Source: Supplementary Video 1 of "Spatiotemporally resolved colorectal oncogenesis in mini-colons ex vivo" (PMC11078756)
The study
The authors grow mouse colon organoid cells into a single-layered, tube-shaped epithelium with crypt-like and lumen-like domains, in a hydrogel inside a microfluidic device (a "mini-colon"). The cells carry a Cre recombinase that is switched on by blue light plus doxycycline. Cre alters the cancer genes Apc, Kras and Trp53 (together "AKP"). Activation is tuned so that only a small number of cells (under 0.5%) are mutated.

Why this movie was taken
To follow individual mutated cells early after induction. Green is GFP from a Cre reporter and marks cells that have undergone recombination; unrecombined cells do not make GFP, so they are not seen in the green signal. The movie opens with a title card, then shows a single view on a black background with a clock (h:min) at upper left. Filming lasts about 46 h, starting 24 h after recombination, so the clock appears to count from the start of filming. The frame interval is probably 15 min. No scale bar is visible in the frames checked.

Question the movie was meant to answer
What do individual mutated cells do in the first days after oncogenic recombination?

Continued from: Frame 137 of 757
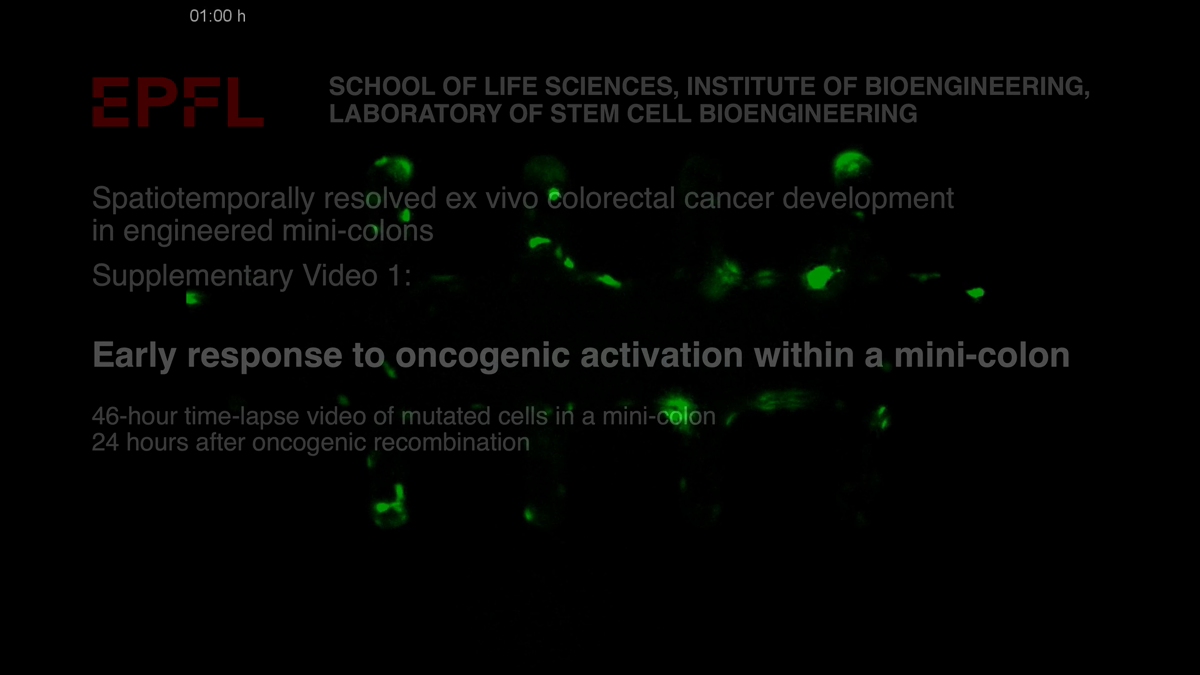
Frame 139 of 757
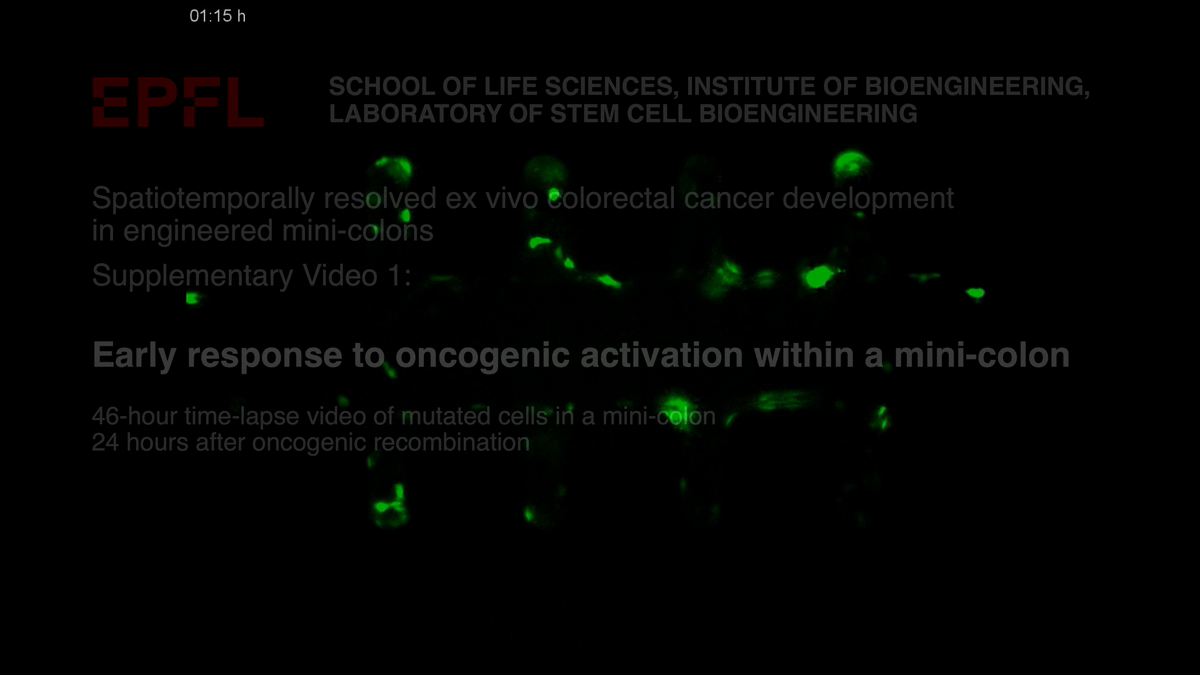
The recombined cells stay anchored in the epithelium as the clock moves from 01:00 to 01:15 h, about 25 hours after recombination. Every GFP-positive cell or group can be matched to its earlier place, and none clearly divides, migrates or is expelled. The brightest patch on the probable lumen-like wall looks slightly more compact and its thin extension is no longer than before, which weakens the idea of a cell crawling outward. The small gap beside it and the notch in the cell at the field border shift only within the range seen earlier, so ordinary cell-shape adjustment or a slight focus change is enough to explain them.

The faint glow in the pockets has not risen noticeably, so there is still no support for cells newly switching on GFP. Seventy-five minutes is too short to tell a cycling mutant from a resting one.

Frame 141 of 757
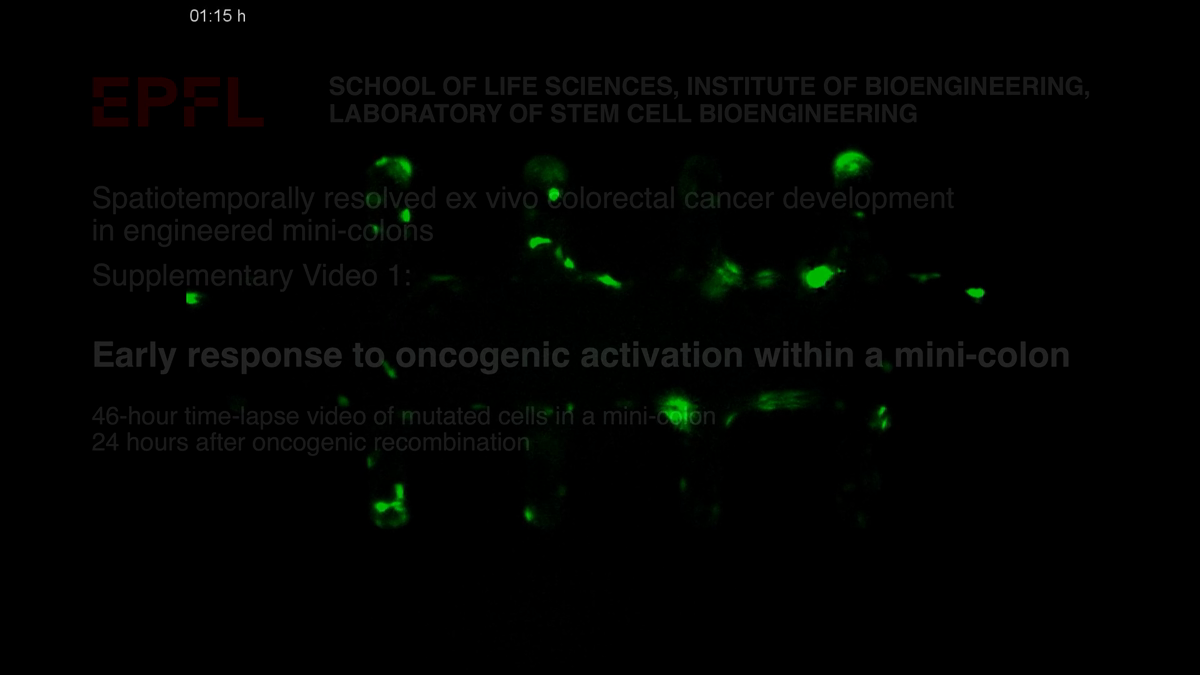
The recombined cells are shown at the same biological moment as before: the clock still reads 01:15 h, and every GFP-positive cell or group keeps its place and outline while the title card fades. The interval therefore adds nothing about division, movement or loss.

In the lower pocket with the irregular group, the bright GFP-positive parts are joined by narrow bridges around dark spaces. The dark spaces could be unrecombined cells wedged between mutated ones, or the pocket's own lumen with mutated cells lining it. If neighbours are interleaved, the group could have arisen from separate recombinations or from sisters that moved apart after dividing, so it should not yet be called a clone. A faint ring along the side of an opposite pocket coincides with a letter of the title card, so it is not evidence of a hollow cell or a cyst.

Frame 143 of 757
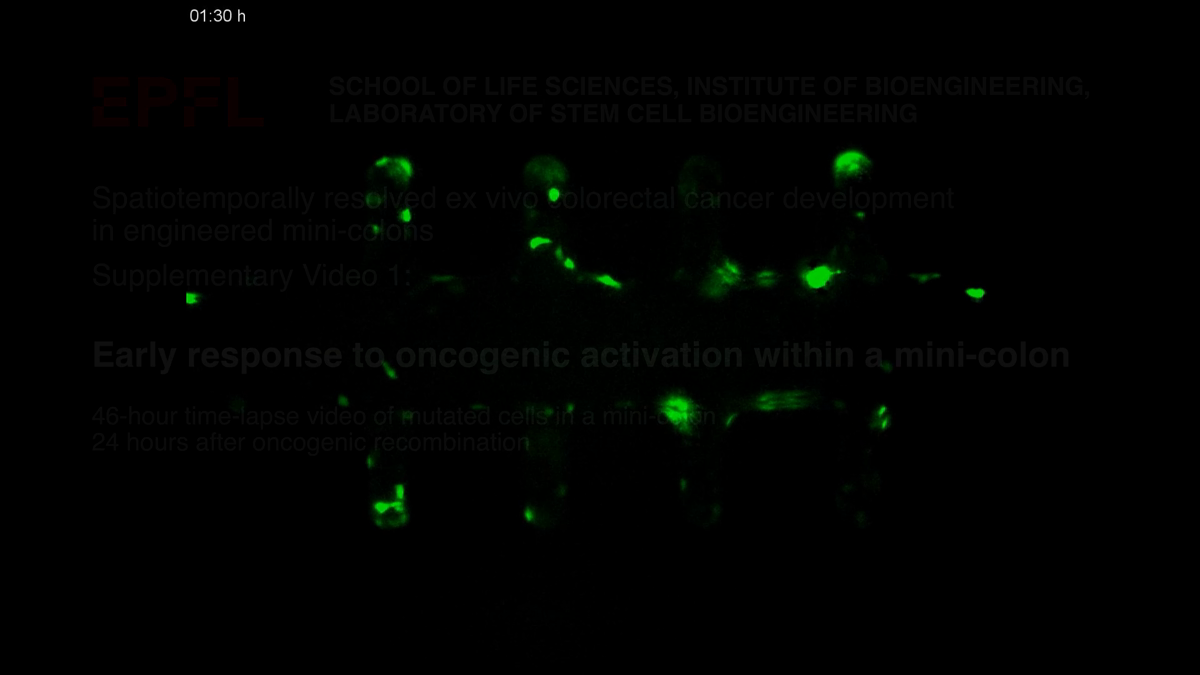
The recombined cells remain anchored as the clock moves from 01:15 to 01:30 h. None clearly divides, migrates or is expelled, and the short line near the upper pocket's mouth and the group in the lower pocket keep their arrangement. The mutants are still behaving like ordinary members of the epithelium, as might be expected if leftover normal APC and p53 are still wearing off, though 90 minutes is too short to show that.

A dim GFP-positive patch does lie on the side of the opposite pocket, but the round outline and brighter rim that seem to surround it still follow a fading letter of the title card. They therefore say nothing about the cell's shape, and give no reason to suspect mitotic rounding, a mucus store or a dying cell there. Once the card has gone, the patch's own outline can be read.

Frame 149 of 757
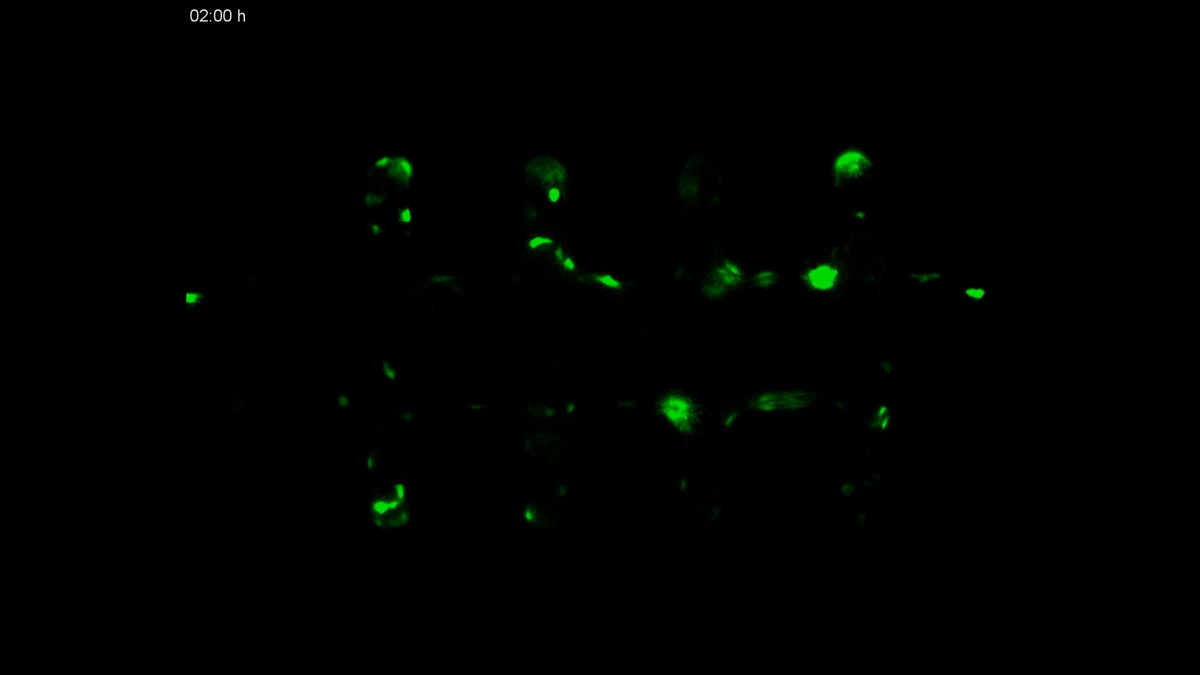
The brightest recombined cell or tight group on the lumen-like wall rounds up between 01:30 and 02:00 h: its outline fills out, its thin extension is lost, and the dark gap beside it closes. Rising cortical tension, as before mitosis or during extrusion, could do this, as could overlapping cells shifting together or a focus change. No split or departure into the lumen follows yet, so it is a candidate to watch.

In the lower pocket, the bright parts of the irregular group now form a more continuous diagonal band, probably from cells changing shape against one another. With the lettering gone, the dim patch in the opposite pocket proves to be flat and irregular with no rim, so there was no rounded cell there.

Elsewhere, the mutants hold their places. They can now be seen both in the crypt-like pockets flanking the lumen and along the walls between them, so the two starting niches can be compared.

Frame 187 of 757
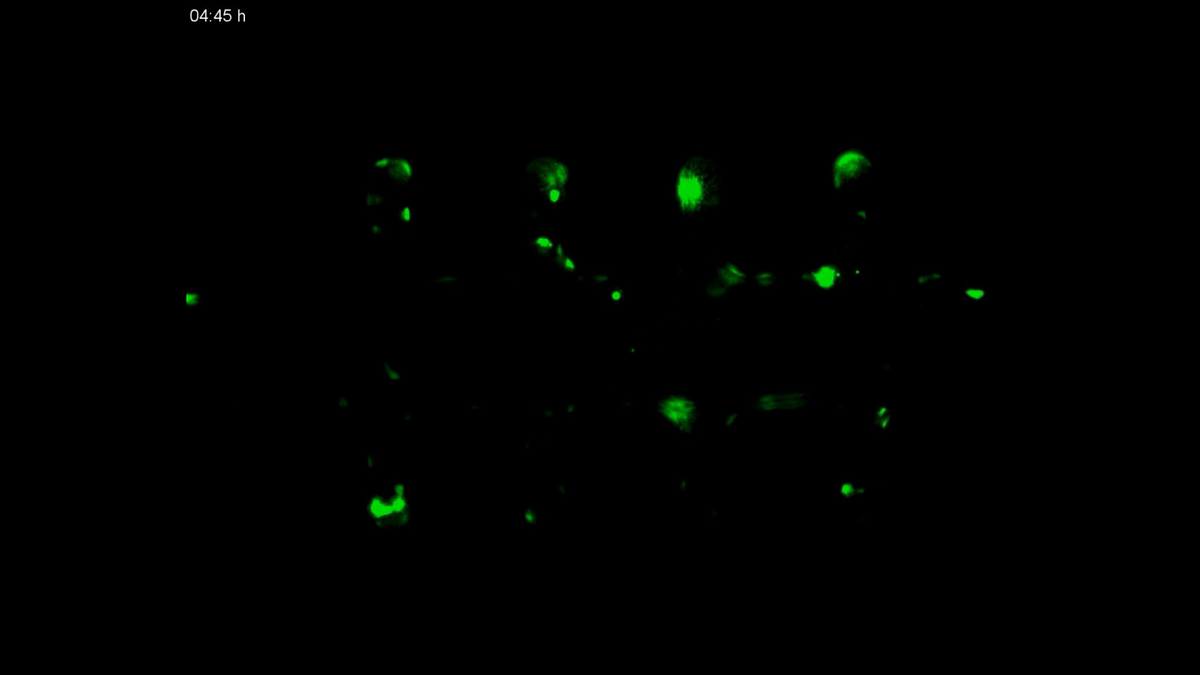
Two recombined cells on the lumen-like wall break up, the first clear losses in this movie. The brightest body, which had rounded up, sheds small GFP-positive fragments by 02:15 h, favouring the onset of death over mitosis, although a compact core persists. By 02:45 h an elongated cell further along the same wall has collapsed into a small sphere amid fragments that scatter into the lumen, while a dimmer neighbour stays in the wall. A curved cell at an upper pocket's mouth starts to round by 04:00 h. Abrupt fragmentation fits apoptosis with shedding. In mouse small intestine, acute Apc loss raises apoptosis (PMC3040687), but normal turnover or light stress could equally be the trigger.

Meanwhile, a dim site in an upper crypt-like pocket brightens steeply from about 02:30 h, and one in a lower pocket becomes a bright, compact body with a small side piece by 03:30 h. Two hours is too short for growth by division, so late GFP accumulation, spreading or movement into focus is more likely. These sites brighten although most others dim together, to about half by 04:45 h, with the pocket glow fading too. A dimming shared so widely is probably bleaching or a focus change, so it does not count as cell loss.

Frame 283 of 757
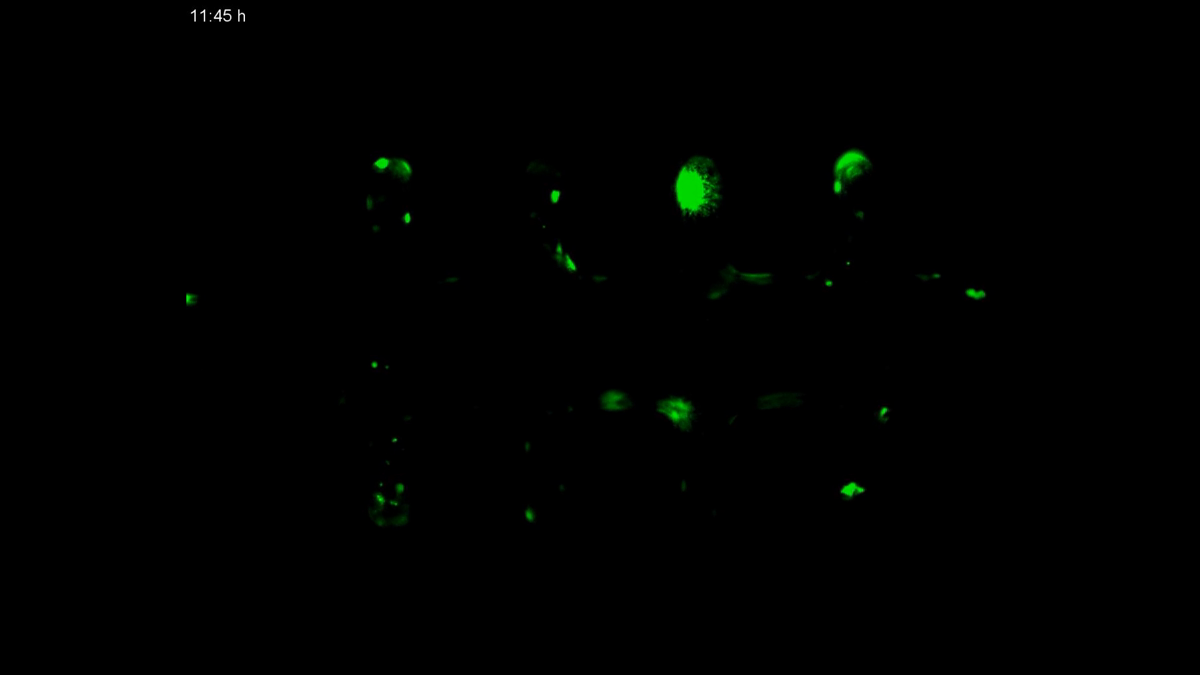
Death now removes recombined cells from both niches, so a crypt-like position does not guarantee survival. The bright group in the lower pocket contracts into one compact mass by 07:00 h, then breaks up from 07:15 h, sending a stream of fragments toward the lumen. By 11:45 h the mass is gone, but dimmer GFP-positive cells lining the pocket's tip remain. At that pocket's mouth, an elongated cell condenses into two unequal spheres by 06:45 h that stay small and unspread, so death is likelier than division. The core on the lumen-like wall collapses to a speck between 08:15 and 08:45 h, and the curved cell at an upper pocket's mouth becomes a sphere with fragments and is gone by 10:00 h. These sequences fit apoptosis and clearance.

A broad patch with radiating edges in the same upper pocket is lost differently. It brightens until 09:00 h, weakens, then loses nearly all its remaining signal between 10:00 and 10:15 h without fragments, while the body touching it stays bright. This is too local for a focus shift and may be membrane rupture or sudden detachment.

Meanwhile, the brightening site in another upper pocket enlarges, with similar radiating edges, and a patch on the lower wall appears from about 08:15 h. One wall cell becomes two-lobed, but division is unproven.

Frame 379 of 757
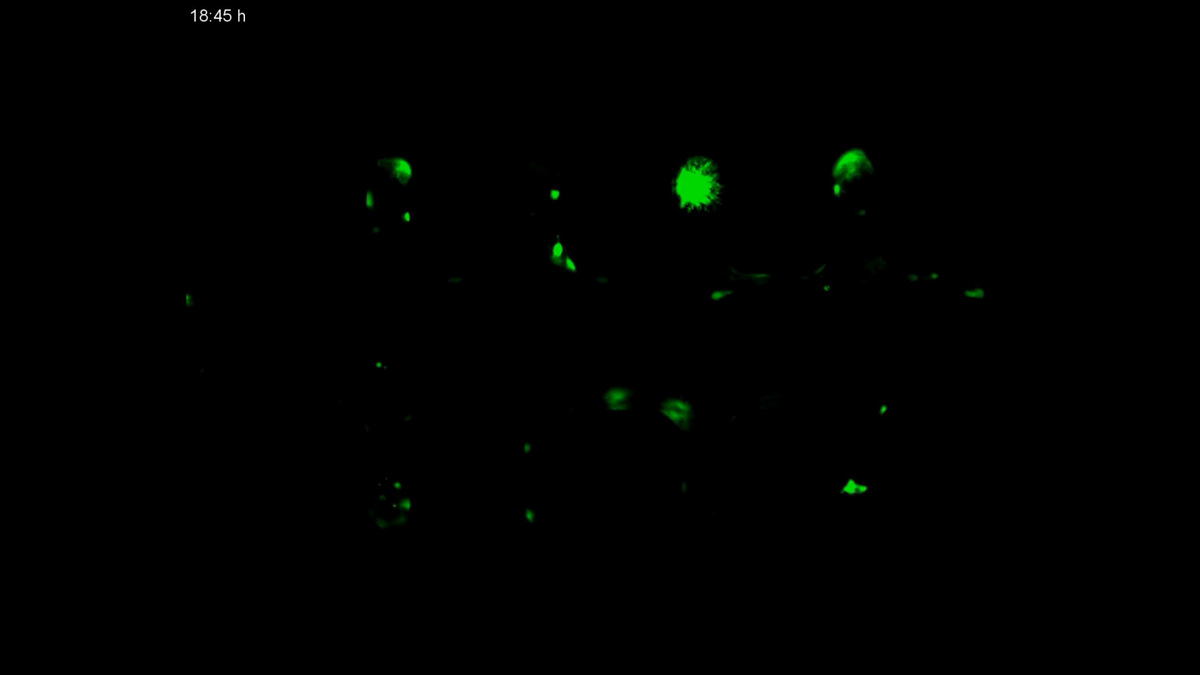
Many surviving recombined cells now persist and reshape, with less fragmentation than in the first 12 hours. In the upper pocket that had brightened, the GFP-positive cell or group fills out to an almost round mass with fine projections by about 13:30 h, then stops enlarging. Spreading between neighbours, several packed cells, GFP accumulation or focus could explain the filling; without visible boundaries, it is not proven to be dividing.

One more death is visible. A body at the tip of an outermost upper pocket brightens and swells until 15:45 h, turns knobbly at 16:00 h, pulls into two lobes by 16:45 h, then shrinks and is gone by 18:45 h. Blebbing and breakup fit apoptosis better than division, because neither lobe survives; the cells beside it are unaffected.

At the mouth of another upper pocket, one of two adjacent cells brightens, then shortens and thickens between 16:15 and 17:45 h. It keeps a thin tail and never becomes a sphere, so this is ordinary reshaping as much as any start of mitosis or extrusion. The two-lobed wall cell is again one elongated body, weakening the division reading.

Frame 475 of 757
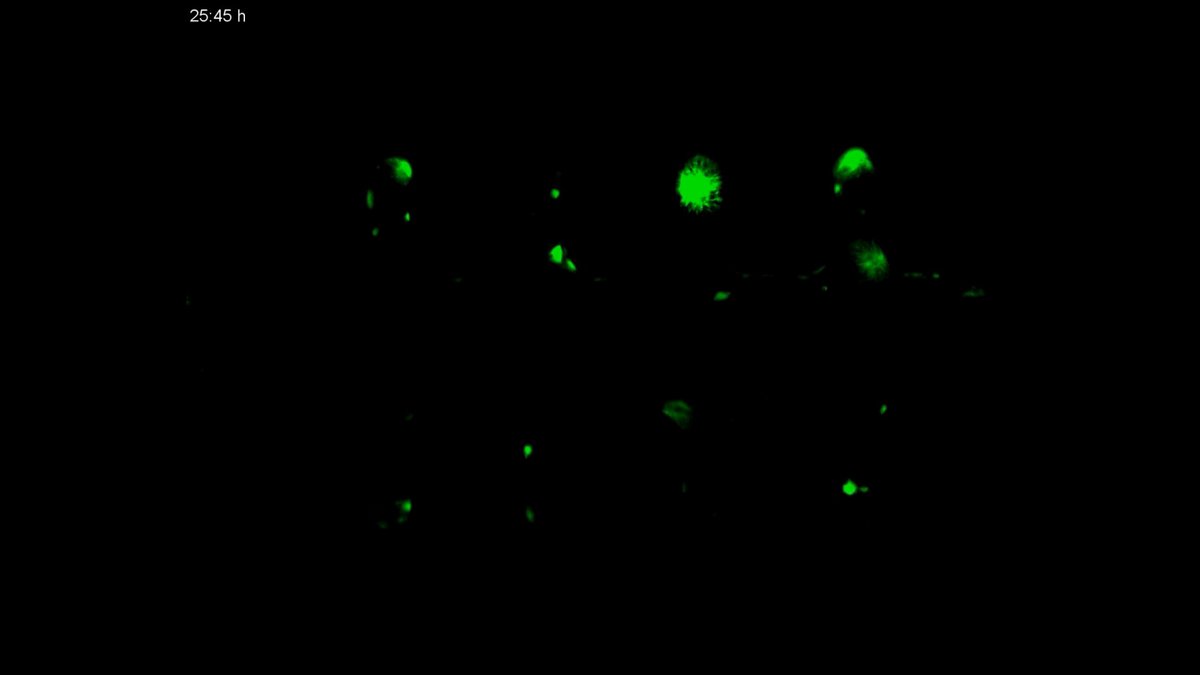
A recombined cell or group at the mouth of the outermost upper pocket, barely visible at 18:45 h, becomes steadily brighter and broader to the end of this interval, while neighbours stay equally sharp. Late GFP accumulation, with or without spreading, fits better than a focus shift. Its fine radiating texture resembles the large round mass, so both may send thin processes between unrecombined cells. That mass no longer enlarges, which gives no support for rapid proliferation.

One of the two diffuse patches on the lower wall holds its brightness to 22:00 h and is completely gone at 22:15 h, leaving no fragments, while the patch beside it is unchanged. Such sudden, local loss rules out gradual GFP decline or a general focus shift and resembles rupture or detachment. In the lower-left pocket the remaining specks clear, but a cell near the tip brightens and stays, so recombined cells survive there. A small cell near the next lower pocket's mouth also brightens.

The cell that had thickened at an upper pocket's mouth stays angular without splitting. In the lower pocket nearest the other end, a lobed cell or group rounds up from about 22:15 h beside a small piece that was there long before, so the piece is not a new daughter.

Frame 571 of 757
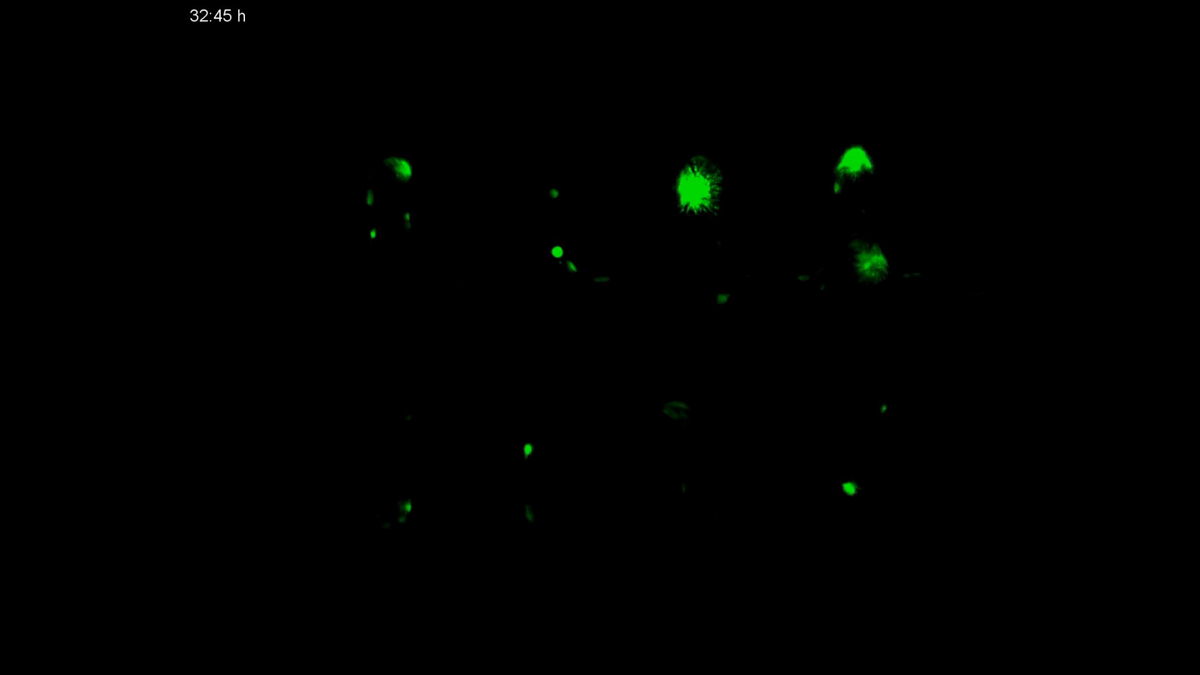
The recombined cells now split between a few bright groups that persist and scattered wall cells that fade, with no clear division. In the outermost upper pocket, the cap at the tip thickens from a crescent into a bell shape, and the group at its mouth brightens slightly and looks more streaked. Local growth, cell rearrangement or GFP accumulation could explain this. The large round mass beside them does not grow, so rapid expansion remains unsupported. In the pocket at the other end, a dim side cell brightens into a compact body.

Along the lumen-like wall, small bodies dim and disappear one after another, one by 28:00 h and another near the field's end by about 32:00 h. This loss without a fragment burst differs from the early deaths and may reflect quiet shedding, GFP loss or leaving focus.

The cell at an upper pocket's mouth is still elongated at 31:45 h, then is a smooth sphere from 32:15 h: mitotic rounding, extrusion and early apoptosis are all possible. In the lower pocket, the small piece thins to a faint thread and is almost gone by 32:45 h while the main body persists, making ordinary division there unlikely.

